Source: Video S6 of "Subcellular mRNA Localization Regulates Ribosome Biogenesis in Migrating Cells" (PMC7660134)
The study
The authors ask where mRNAs coding for ribosomal proteins sit in migrating human cells, and what places them there. Cells are grown on filters with 3 µm pores, through which they can extend protrusions but not pass their cell bodies.

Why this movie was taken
It tests the 5′TOP motif, a pyrimidine stretch at the 5′ end of these mRNAs. Live MDA-MB231 breast cancer cells carry a doxycycline-inducible reporter mRNA with a mutant 5′TOP and MS2 repeats, plus MCP-GFP, which binds the repeats. Bound mRNA particles appear as spots; unbound MCP-GFP is diffuse. Doxycycline was given at 2 µg/mL for 12 h, and protrusions were induced for 2 h before imaging. Single greyscale panel, spinning disk confocal, 100× magnification, viewed from the bottom of the filter; 200 ms frames for 3 s. Dashed lines probably outline protrusions (not explained for the movie). No scale bar or clock visible.

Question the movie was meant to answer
How is the MCP-GFP signal distributed in protrusions when the reporter carries the mutant motif?

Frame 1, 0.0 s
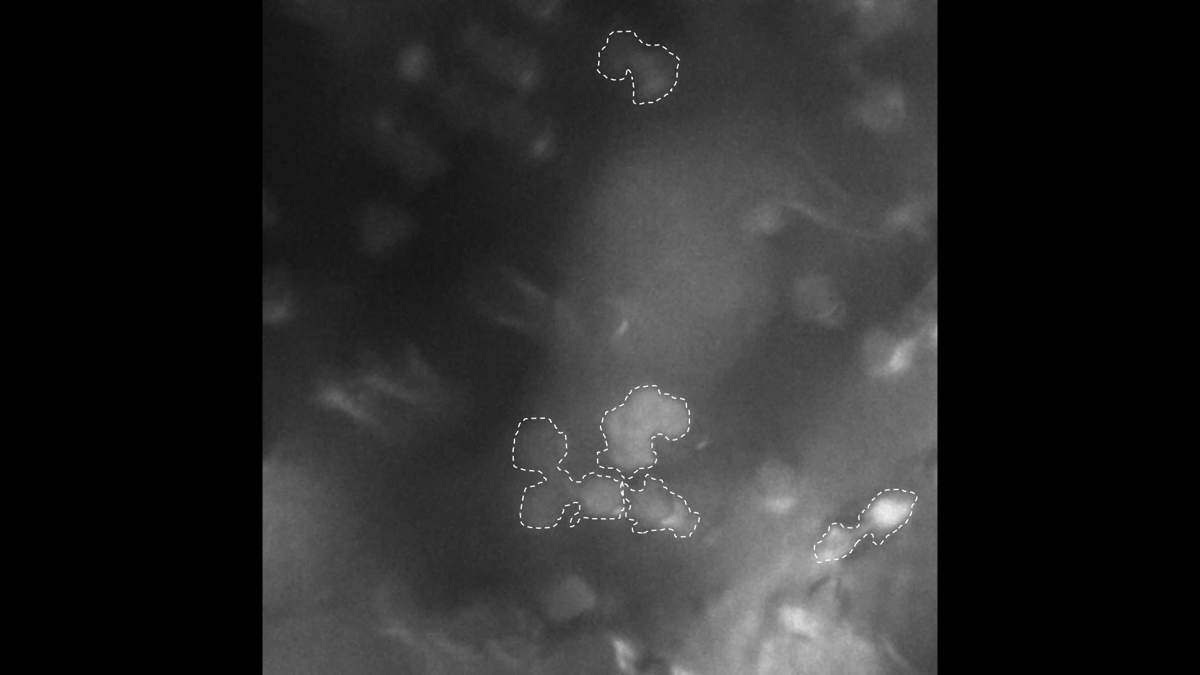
These breast cancer cells have pushed protrusions through 3 µm pores while their bodies, too large to follow, stay above the filter, probably giving the broad out-of-focus haze. A migrating cell can stock its protrusions with chosen mRNAs, carried along the cytoskeleton or trapped on arrival, and so make proteins locally. Ribosomal protein mRNAs begin with a 5′TOP motif, known from other work to bind LARP1 (PMC5419741) and tie their translation to mTOR signalling. Here the reporter's motif is mutated, testing whether the mRNA still reaches protrusions without it. MCP-GFP reports this: many copies on one transcript's MS2 repeats should form a compact, mobile spot, whereas unbound protein spreads through the cytosol.

At this moment the lobed, outlined protrusions are filled with mostly smooth MCP-GFP signal. The brightest lobe, in the slender two-lobed protrusion, is too broad to be one mRNA and probably reflects thicker cytoplasm or more MCP-GFP; a smaller patch in one of the clustered protrusions is also irregular. The one small bright area lies where the adjoining protrusion faces that one, so it could be thickened membrane at their contact or, less likely, a held transcript. MCP-GFP clearly enters protrusions, so the lack of clear spots is not for want of the protein. Still, one frame cannot exclude dim or out-of-focus mRNAs, nor show that reporter mRNA is present in the cell bodies.

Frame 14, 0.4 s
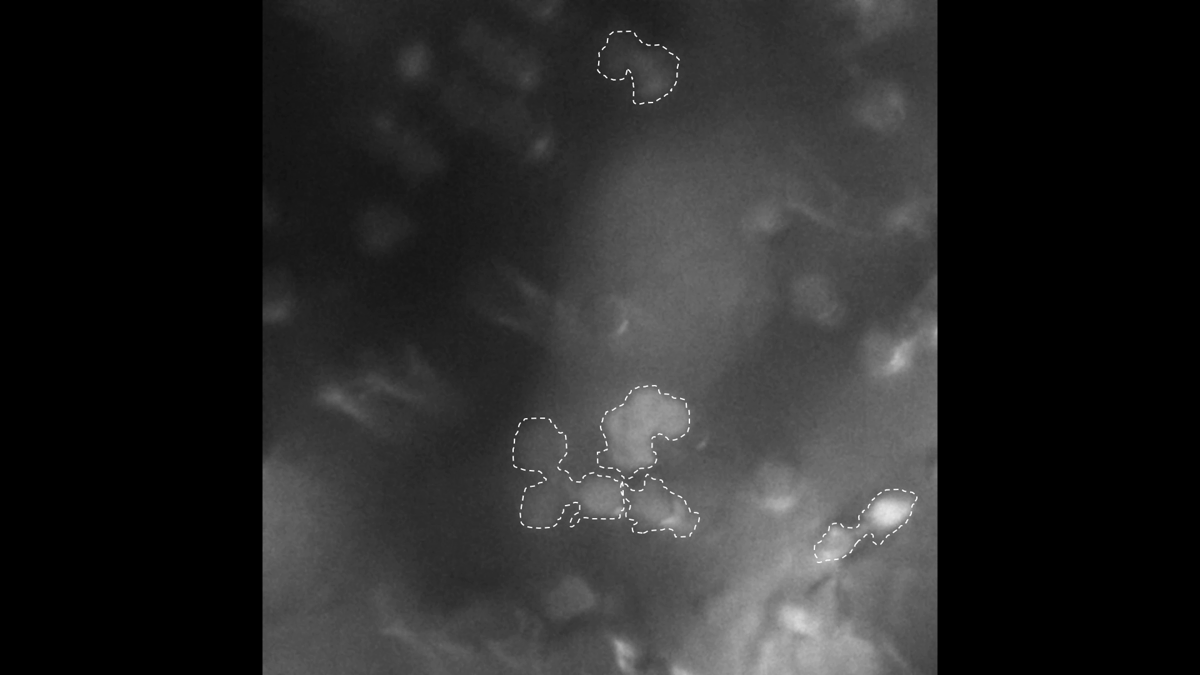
The protrusions did not visibly change over these 0.4 s: MCP-GFP stays smooth inside them, and no compact spot appears or shifts position. That adds something to the single frame, because free mRNA particles in other cells typically move a few tenths of a micrometre in this time, so a bright one in focus would probably have shown itself by moving. Very fast particles could still blur within an exposure, and dim ones could be lost in the haze.

The bright lobe of the slender protrusion and the irregular patch in the clustered one both hold their place and shape, as a thicker region or a fold of the cell might, and unlike mobile transcripts. Unbound MCP-GFP should cross a few micrometres in about a second or less, so if the two lobes share cytoplasm through their neck, greater thickness explains the lasting difference better than a local excess of free protein.

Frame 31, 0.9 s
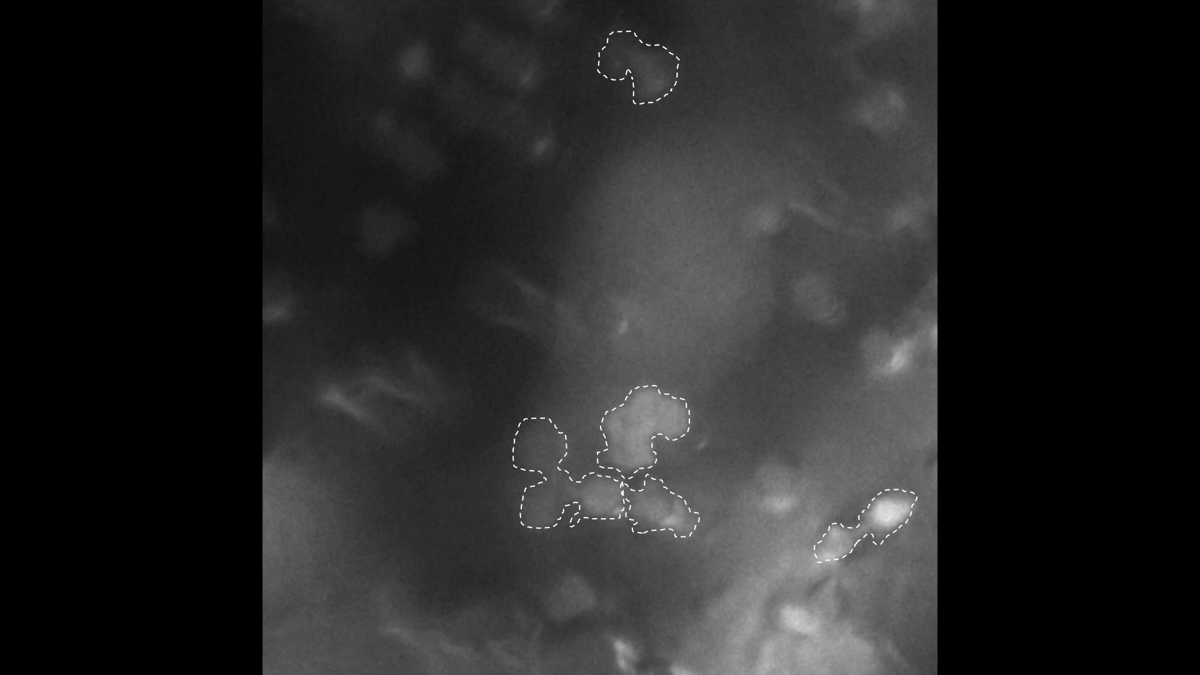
The protrusions keep their smooth MCP-GFP filling, and over this half second I see no convincing compact particle cross them. That extends the window in which an in-focus, bright reporter mRNA could have revealed itself. The brightest lobe of the slender protrusion again stays in place, as expected for thick cytoplasm.

MCP-GFP has begun to fade, by about 6% since the start in the largest protrusion, with a similar loss in the haze. A loss shared by separate protrusions and the cell bodies points to photobleaching rather than export or breakdown of the protein.

The irregular patch in the clustered protrusion keeps its place and its contrast with the cytoplasm beside it, so it still reads as a fold or ridge more readily than as mobile transcripts. The faint small area at the facing edge of the adjoining protrusion also stays where it was at the start. That stillness fits membrane at a contact, although a tethered transcript would look much the same.

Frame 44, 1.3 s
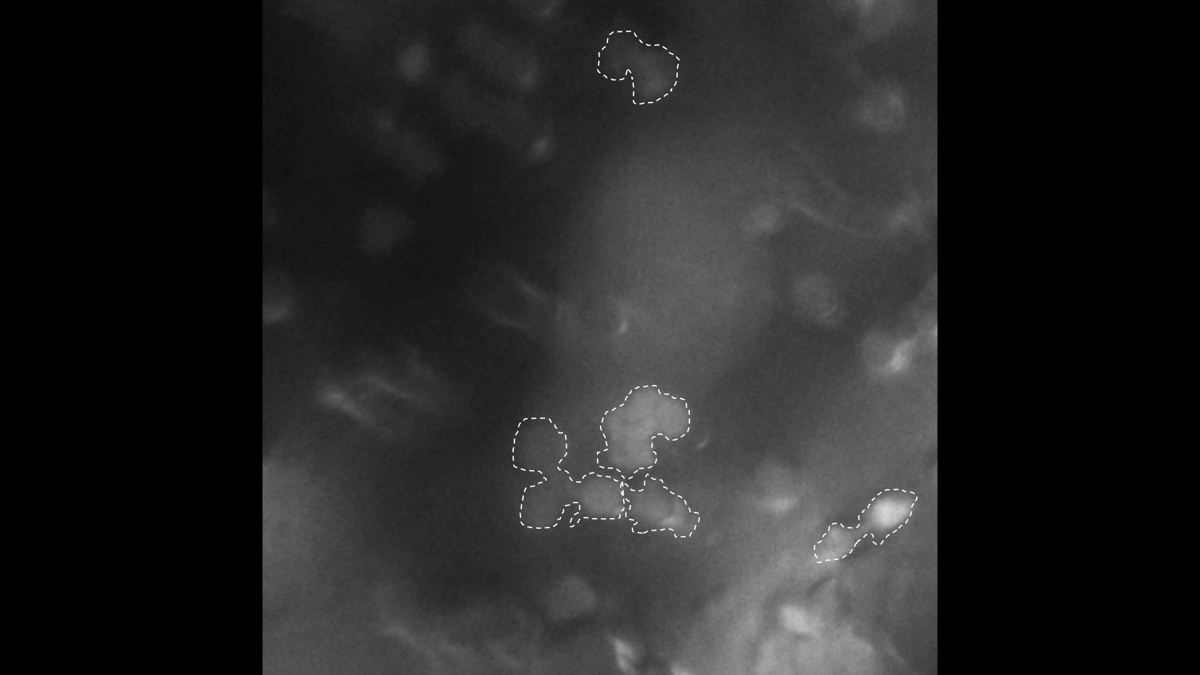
The protrusions did not visibly rearrange: MCP-GFP still fills them smoothly, and no compact particle appears, travels or leaves, while the signal keeps fading, now by about 11% in the largest protrusion. The longer record also weighs against a second possibility. A transcript anchored to the cytoskeleton or held in a translating complex might barely move, but it should then return as a small spot in the same place in frame after frame.

Only one small feature does this: the faint bright area where the adjoining protrusion faces the one with the patch. It is somewhat broad for a single mRNA and sits on the border, so membrane at the contact remains likelier, but an anchored transcript there cannot be ruled out. Elsewhere neither mobile nor anchored reporter mRNA is evident, although a weakly labelled or deeper transcript could still be hidden by free MCP-GFP. The patch in the clustered protrusion stays broad and in place, which favours a fold over a cluster of transcripts.

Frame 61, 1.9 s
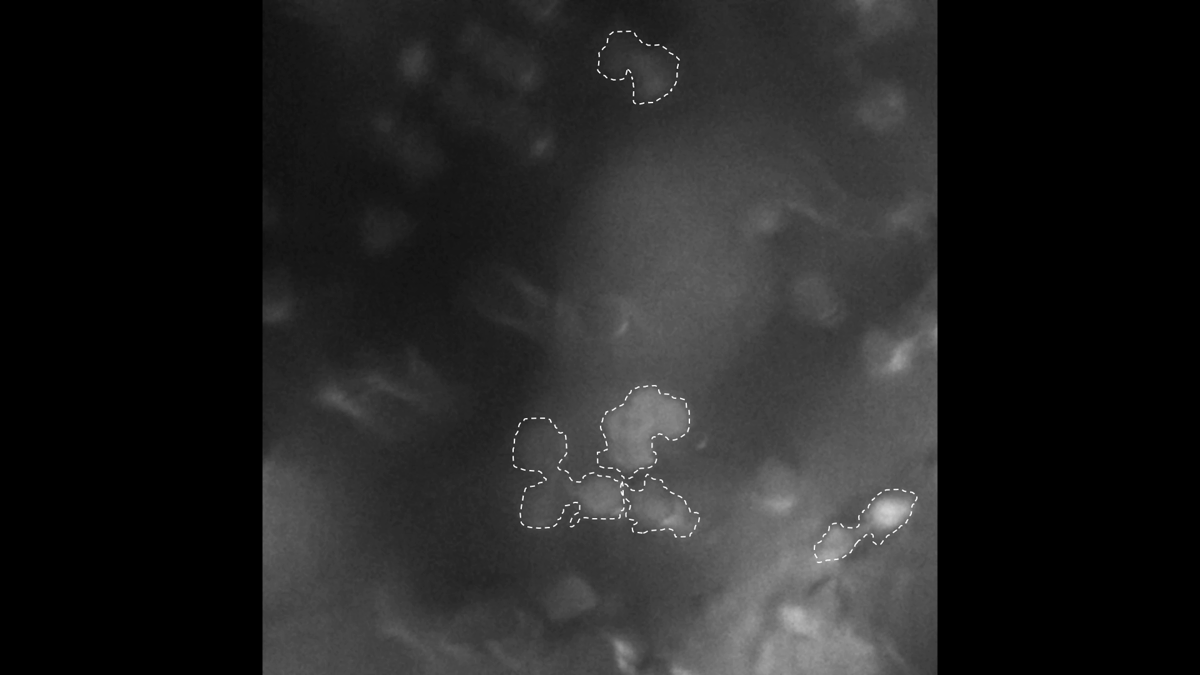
MCP-GFP remains smooth inside the protrusions, and no compact particle enters, crosses or newly settles at one site, while the fade reaches about 15% in the largest protrusion. The graininess that changes from one exposure to the next is no stronger inside the outlines than in the haze at the same brightness, as expected for protrusions holding mainly unbound MCP-GFP, with little or no detectable mutant reporter mRNA.

The paper's matching movie, probably the wild-type reporter, shows what the alternative looks like: two of its outlined protrusions carry coarse bright grains that shift between exposures. The contrast is what one would expect if the 5′TOP motif helps bring or keep these transcripts in protrusions, though a few cells cannot separate failed localisation from low expression.

The slender protrusion keeps its bright lobe and dimmer neighbour in the same proportion, still consistent with unequal cytoplasmic thickness. The clustered protrusion likewise keeps its broad patch, so a fold remains likelier than travelling transcripts.

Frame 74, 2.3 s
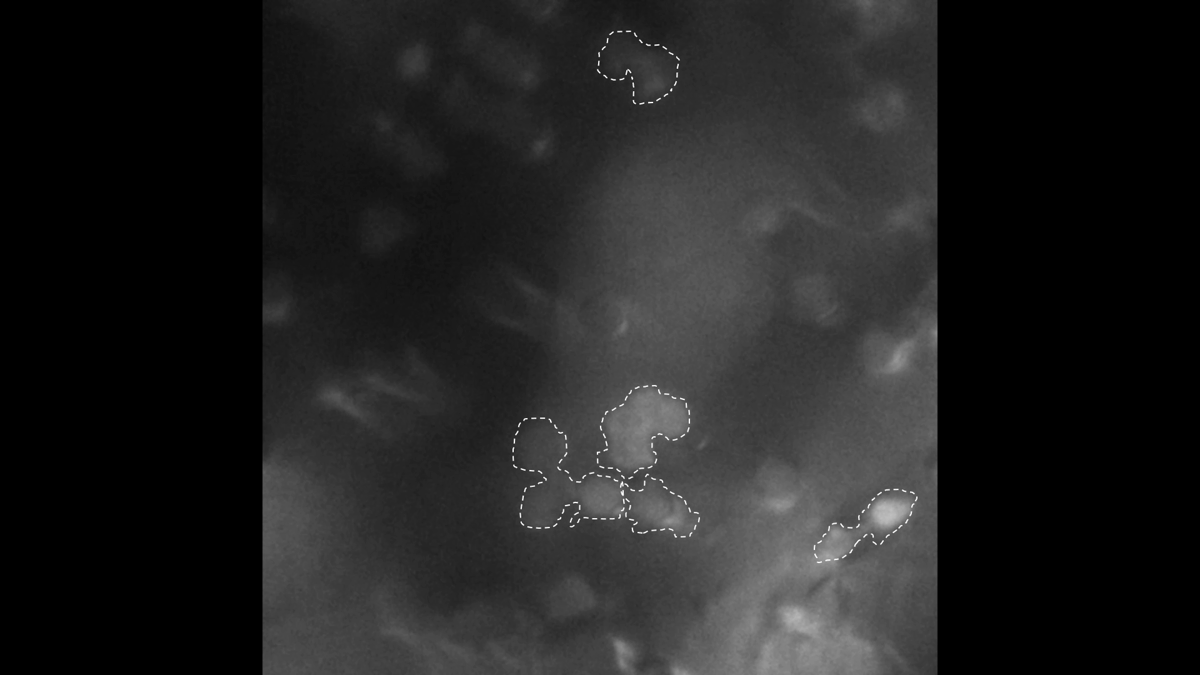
MCP-GFP still fills the protrusions smoothly, and no compact particle appears or travels, while the fade nears 20% in the largest protrusion. In many MS2 systems MCP carries a nuclear localisation signal, which keeps much of the unbound protein out of the cytoplasm (PMC6913125). The paper's movies of spread cells fit this, as their nuclei are far brighter than their cytoplasm. Here enough MCP-GFP nevertheless reaches the protrusions to set a background that a transcript must outshine. Dim lobes, such as those of the isolated protrusion far from the cluster, should hide a spot least, yet they show none, although a transcript outside the focal plane would still be missed.

The patch in the clustered protrusion keeps its streaked outline in the same place, so it is still best read as a stable fold or ridge. The small bright area at the facing edge of its neighbour also stays put.

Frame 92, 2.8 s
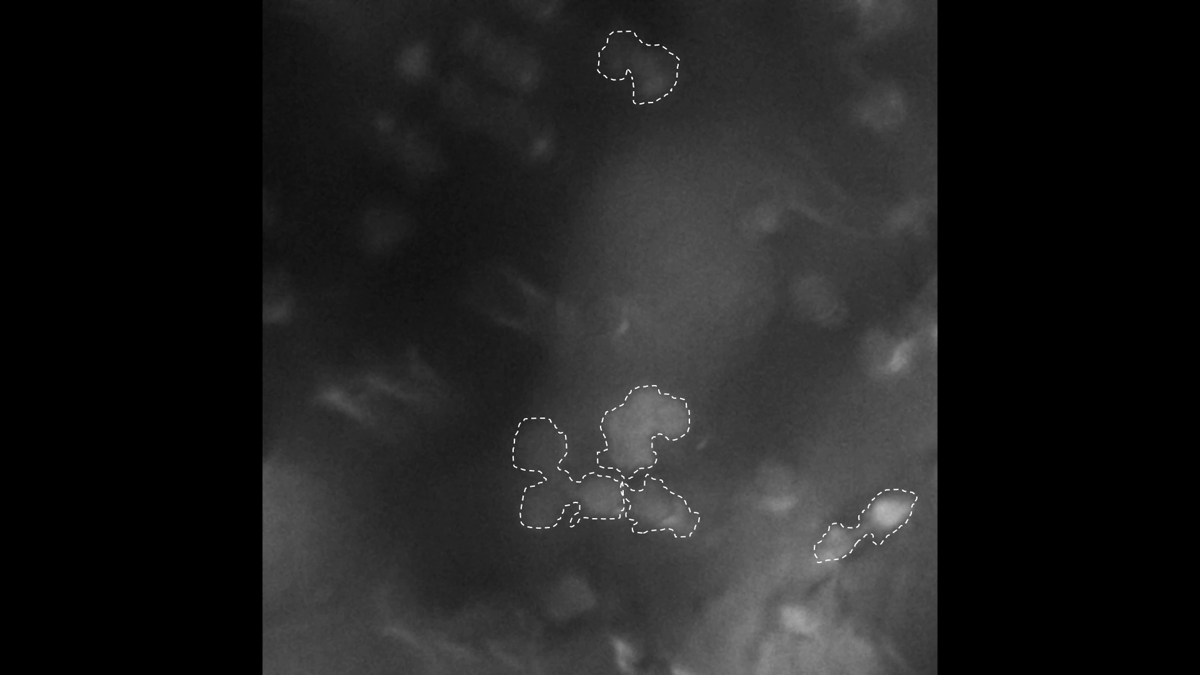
MCP-GFP still fills the protrusions smoothly, and no compact particle enters or crosses them. The fade is now about 24% in the largest protrusion, so the latest exposures are less able to reveal a weak transcript. The patch in the clustered protrusion dims along with its surroundings and does not move, still best read as a stable fold.

Nearly three seconds of imaging is short, but the protrusions had two hours to fill. At the 0.1 to 0.4 µm²/s measured for β-actin mRNA in fibroblasts (PMC4764586), even an mRNA drifting by diffusion alone could pass a filter about 10 µm thick within minutes. Poor retention alone should therefore not empty a protrusion, because free transcripts would tend toward their density in the cell body. Having almost none would need restricted entry, faster local loss or a reporter that is scarce throughout the cell. LARP1 stabilises 5′TOP mRNAs in other work, most notably when mTOR is inhibited (PMC11649897), so scarcity is a real possibility, unless dim transcripts are simply being missed.

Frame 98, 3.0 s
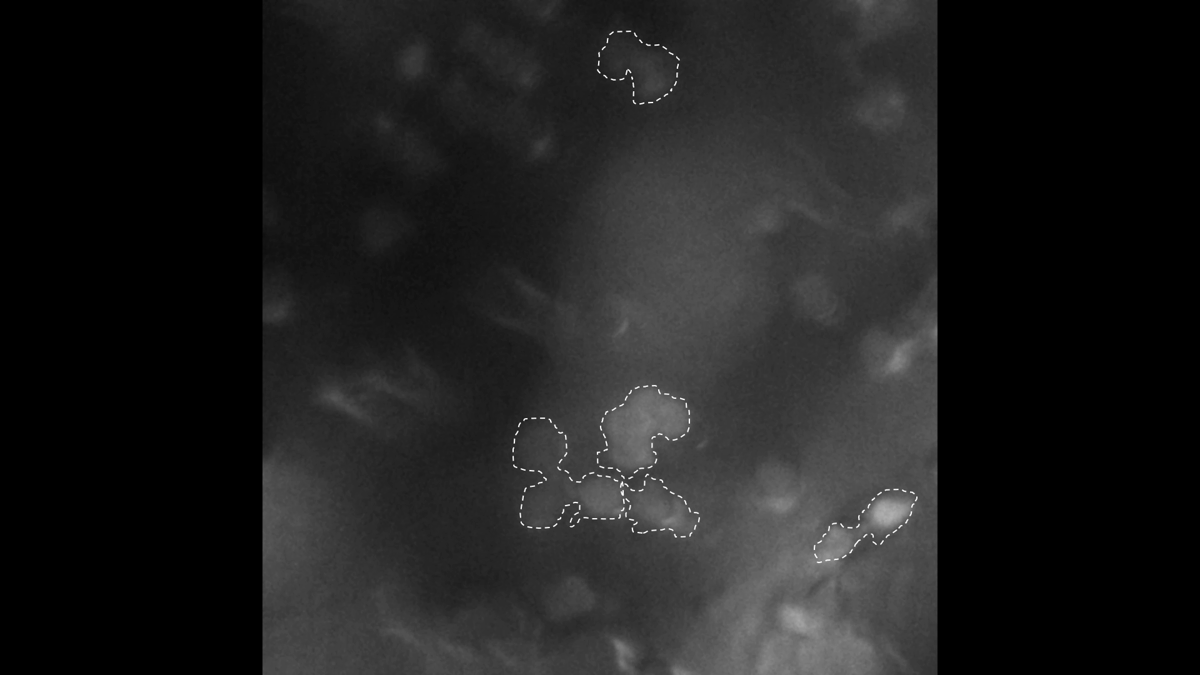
The protrusions did not visibly change in this last 0.2 s: MCP-GFP stays smooth inside them, and no compact particle appears or moves. The bright lobe of the slender protrusion and the patch in the clustered one keep their places. Across the movie the largest protrusion has lost about 26% of its signal, and the haze of the cell bodies nearly as much, as expected for photobleaching and not for a change in where MCP-GFP sits.

So across the three seconds, the answer is a mainly diffuse MCP-GFP signal, with no convincing mutant reporter particles in the outlined protrusions. One small, fixed bright area at the border between two clustered protrusions stays unexplained. In the paper's matching movie, probably the wild-type reporter, two protrusions show coarse, shifting grains at similar brightness, so the imaging can reveal such particles. In another, probably the induced mutant reporter in a spread cell, the cytoplasm is grainy too, which suggests that the mutant mRNA can be made. Together these favour a localisation defect over a mere lack of reporter, making loss of the 5′TOP motif the likely cause, though the cell bodies of these particular cells were not examined.

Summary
These breast cancer cells send protrusions through pores that hold back their bodies, and can stock them with selected mRNAs for local protein synthesis. From other work, the 5′TOP motif of ribosomal protein mRNAs binds LARP1 (PMC5419741); here the motif is mutated. A reporter mRNA coated with MCP-GFP should appear as a compact spot, while unbound MCP-GFP spreads through cytosol.

At 0.0 s MCP-GFP fills the outlined protrusions smoothly, and through 3.0 s I see no convincing particle enter, cross or leave. The bright lobe of the slender protrusion and the streaked patch in the clustered one keep their places, probably as thick cytoplasm and a fold. A small bright area at the border between two clustered protrusions is there from the start and also stays put. The one steady change is a fade, about 26% in the largest protrusion and nearly as much in the haze, so probably photobleaching; it makes late spots harder to detect.

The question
In protrusions carrying the mutant reporter, MCP-GFP is mainly diffuse, without convincing mRNA particles. The frames at 0.0, 0.9, 1.9, 2.3 and 3.0 s all show this, most usefully the early ones, before the signal dims. Graininess that changes between exposures is no stronger inside the outlines than in the haze at equal brightness. In the matching movie, probably the wild-type reporter, it is about 1.4 to 2 times stronger inside two outlined protrusions than in that movie's haze. The absence of such grains here is therefore informative, though simulated spots only 10% brighter than the cytoplasm were often missed, whereas most at 15 to 20% were found. The movie itself does not show why spots are lacking. A movie that is probably the induced mutant reporter in a spread cell has grainy cytoplasm, which argues against a reporter that is never made. Reporter mRNA levels in the bodies of these cells are still needed. The identities of all these movies, this one included, are inferred from file order and content.

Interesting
1. Neighbouring protrusions differ in MCP-GFP signal: the largest is about 1.8 times as bright as the dim linked lobe beside it throughout, even as both fade. They may belong to cells expressing different amounts, or differ in thickness. I am confident of the difference, not its cause. A second, inert cytosolic fluorophore and a membrane dye would separate these.

2. The streaked patch in one clustered protrusion persists for three seconds. A membrane fold or ridge is likeliest, but a static assembly holding MCP-GFP, with or without RNA, remains possible; my confidence is moderate. A membrane marker, single-molecule FISH against the reporter and an MCP mutant unable to bind RNA would test this.

3. A small bright area where two clustered protrusions face each other recurs at the same site in every exposure, roughly 15 to 27% brighter than the lobe beside it. Membrane at a contact is likeliest, but one or a few anchored transcripts are possible; my confidence is low. Single-molecule FISH at the same site, with a membrane marker, would decide it.

